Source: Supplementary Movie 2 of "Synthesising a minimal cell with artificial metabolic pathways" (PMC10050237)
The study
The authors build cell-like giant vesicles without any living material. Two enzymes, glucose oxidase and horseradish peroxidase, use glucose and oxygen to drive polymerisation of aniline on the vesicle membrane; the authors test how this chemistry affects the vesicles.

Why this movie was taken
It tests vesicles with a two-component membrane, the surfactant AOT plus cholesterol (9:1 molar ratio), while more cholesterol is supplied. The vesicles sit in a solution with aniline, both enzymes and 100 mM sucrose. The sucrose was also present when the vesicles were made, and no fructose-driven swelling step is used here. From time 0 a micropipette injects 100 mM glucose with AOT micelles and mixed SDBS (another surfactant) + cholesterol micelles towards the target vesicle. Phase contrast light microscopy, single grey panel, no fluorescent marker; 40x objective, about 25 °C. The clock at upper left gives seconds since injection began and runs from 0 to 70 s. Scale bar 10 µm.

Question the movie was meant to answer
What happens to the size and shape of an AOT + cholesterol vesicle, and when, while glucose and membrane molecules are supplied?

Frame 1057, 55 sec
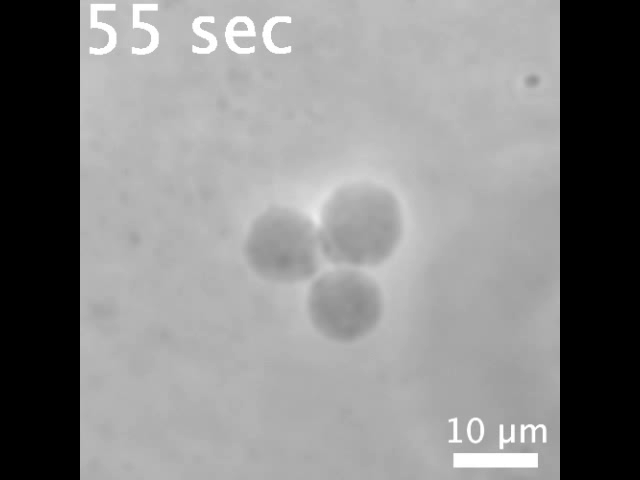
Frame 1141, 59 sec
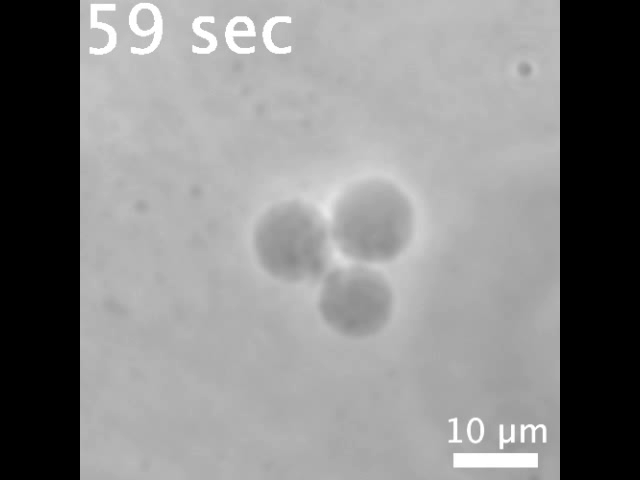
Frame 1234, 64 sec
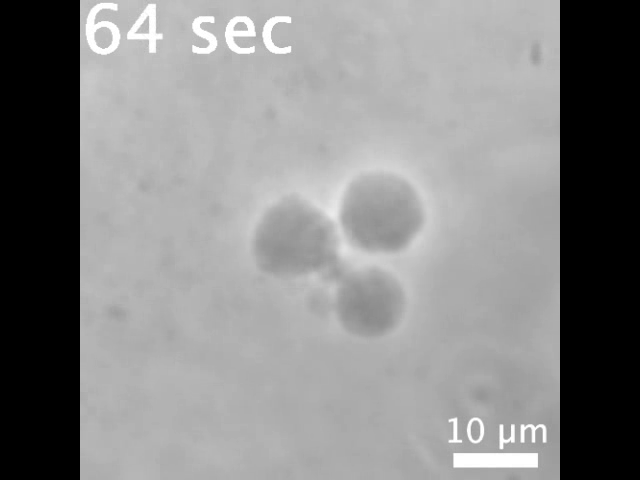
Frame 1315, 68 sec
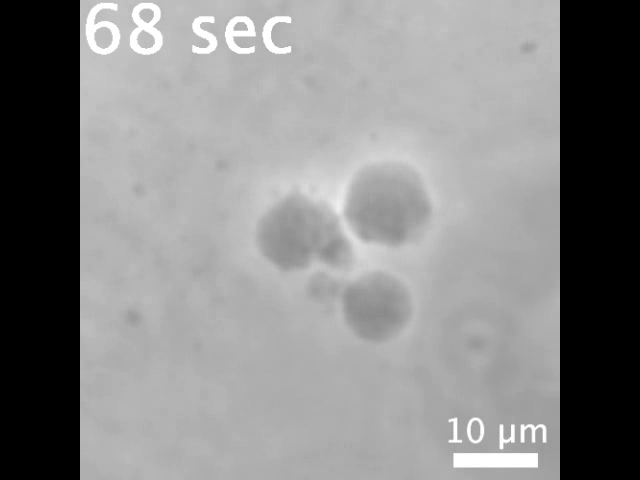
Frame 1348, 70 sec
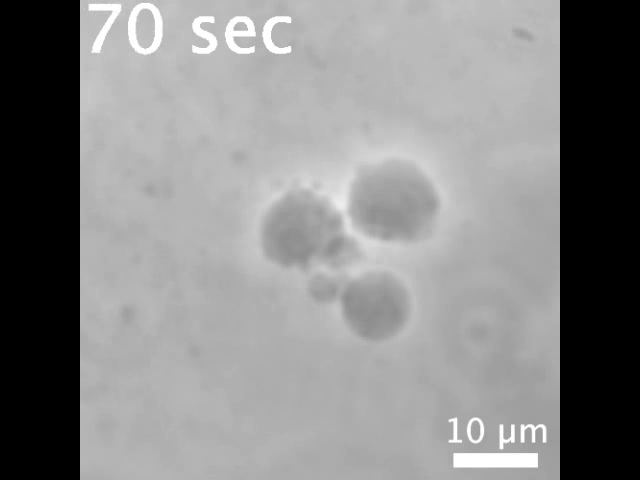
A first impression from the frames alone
Lobes from one parent vesicle respond differently: the newest crumples first, the upper follows, the lower stays smooth. Seen: the third lobe becomes bumpy from about 61 s and knobbly after 65 s, the upper lobe becomes angular and scalloped by about 69-70 s, and the lower lobe keeps a smooth round edge. All three are within about 12 µm of each other. Inference: the order could report unequal micelle delivery, different membrane composition set during budding, or closed necks that isolate lobes. The lower lobe also kept losing volume, which by itself should leave it slacker, so its smoothness is the more surprising. If composition is sorted at division, sister compartments would inherit different mechanical states.

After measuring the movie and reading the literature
Sister vesicles roughen unequally under the same feed
In one recording, two of three touching artificial vesicles descended from one parent turned bumpy or angular within about ten seconds while the third stayed round until the recording stopped; why they differ was not tested.

What could not be tested comes first: there is no membrane label, no view of the pipettes and no curvature measurement per vesicle, so the cause of the difference between sisters stays open.

The movie follows one AOT + cholesterol vesicle that divides into three touching spheres: 2b (upper), 3a (lower) and 3b (left). In the last ten seconds 2 of these 3 change shape. The left lobe carries knobs from about 59-61 s, the upper becomes angular, and the lower stays round. On equal outward arcs, contour roughness rises from about 0.08 to as much as 0.20 µm in 2b and from about 0.09 to 0.14 µm in 3b, while 3a holds at 0.053-0.061 µm with similar edge contrast.

Some measurements go against a clean story. Only 24% of late 3b frames pass the strict threshold, 3b was rougher than 3a beforehand, and with a plain circle fit its rise is small. A second tracer gives 3a a slight final rise. So the unequal response is sound, mainly through 2b's outline and 3b's visible knobs, but the order 3b before 2b is modest. "Stays smooth" means only until 70 s; a satellite lies beside 3a from about 64 s.

Newest-first is not a birth-order rule: 3a and 3b are sisters of one division, and the older 2b roughens while 3a does not. The lower lobe's earlier shrinkage is largely division: its parent held 641 µm3, and 3a plus 3b hold 563-683 µm3 afterwards. Later loss is unresolved, so its roundness is not clearly surprising.

The simplest reading is the start of small-bud formation. Knobs on 3b run into satellites the paper labels as great-granddaughters, and the authors explain the 67 s stage by membrane uptake outrunning flip-flop. Lobes may cross that threshold at different moments. Against this, 2b looks polygonal rather than budded. A similar knobbly lobe occurs in 1 of 5 other movies (Movie 5), with Movie 4 only suggestive. The cholesterol-free vesicle elongates without dividing, so it is no test.

Unequal delivery, inherited composition and unresolved necks all remain. My flow estimate found no clear stream, and injection was adjusted by hand; the paper states division was complete.

Fig. 4a already pictures the event; only the comparison among lobes is left as new. Uneven dye between mother and bud is published in another vesicle system. This is a modest new case of a known instability, seen once here.

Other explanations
1) Unequal delivery from the injected stream, about 20%. For: flow was adjusted by hand and two opposed flows are used. Against or missing: pipettes out of view; my flow estimate gave about (1,-1) px per kept frame above the cluster and essentially none elsewhere, so no stream direction was established.
2) Inherited composition (cholesterol, SDBS, polyaniline or leaflet imbalance unequal after division), about 10%. For: 2b looked paler from birth; mother/bud dye difference published in another system. Against: paleness may be thickness or focus; no label.
3) 3a drains excess membrane into a neighbour or satellite, about 10%. For: satellite and an extra body beside 3a at 64-70 s. Against: paper states complete division was confirmed; necks unresolved here.
4) Stiff polymer shell or osmotic deflation, about 5%: 2b's facets fit; no lobe volume drop was measured.
5) Focus or compression artefact, about 5%: it could affect 3b's small outline rise, less so 2b's shape or the visible knobs.
Birth order as a rule is contradicted: 3a and 3b come from the same division, and the older 2b roughens while 3a does not.

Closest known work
PMC10050237 (opened, the source, nearest): pictures this very event and explains the small-bud stage; left over is only the comparison among the three lobes. PMC6336860 (opened, passages): mother and bud differ in dye distribution and contrast, and some vesicles become bordered by small buds; different chemistry and minutes, and no sister roughening in the passages read. PMC9224789 (opened, passages): review citing AOT/polyaniline growth and division; nothing on sister differences in the passages read. The source's ref. 23 (not opened, known through the source text): daughters of AOT + cholesterol vesicles made multiple smaller vesicles. PMC6096984 and PMC8306738 (abstracts only): area gain and composition affect budding.

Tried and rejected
Full contour tracing jumped to neighbours. Global threshold failed on the pale lobe and halo. Radii from the five-term half-arc fit are degenerate. The 2b radius at 68-70 s (5.51 µm) and the 2b fits at frames 622 and 850 are not trusted. Flow tracking inconclusive. Movie 5 roughness judged by eye because focus changes.

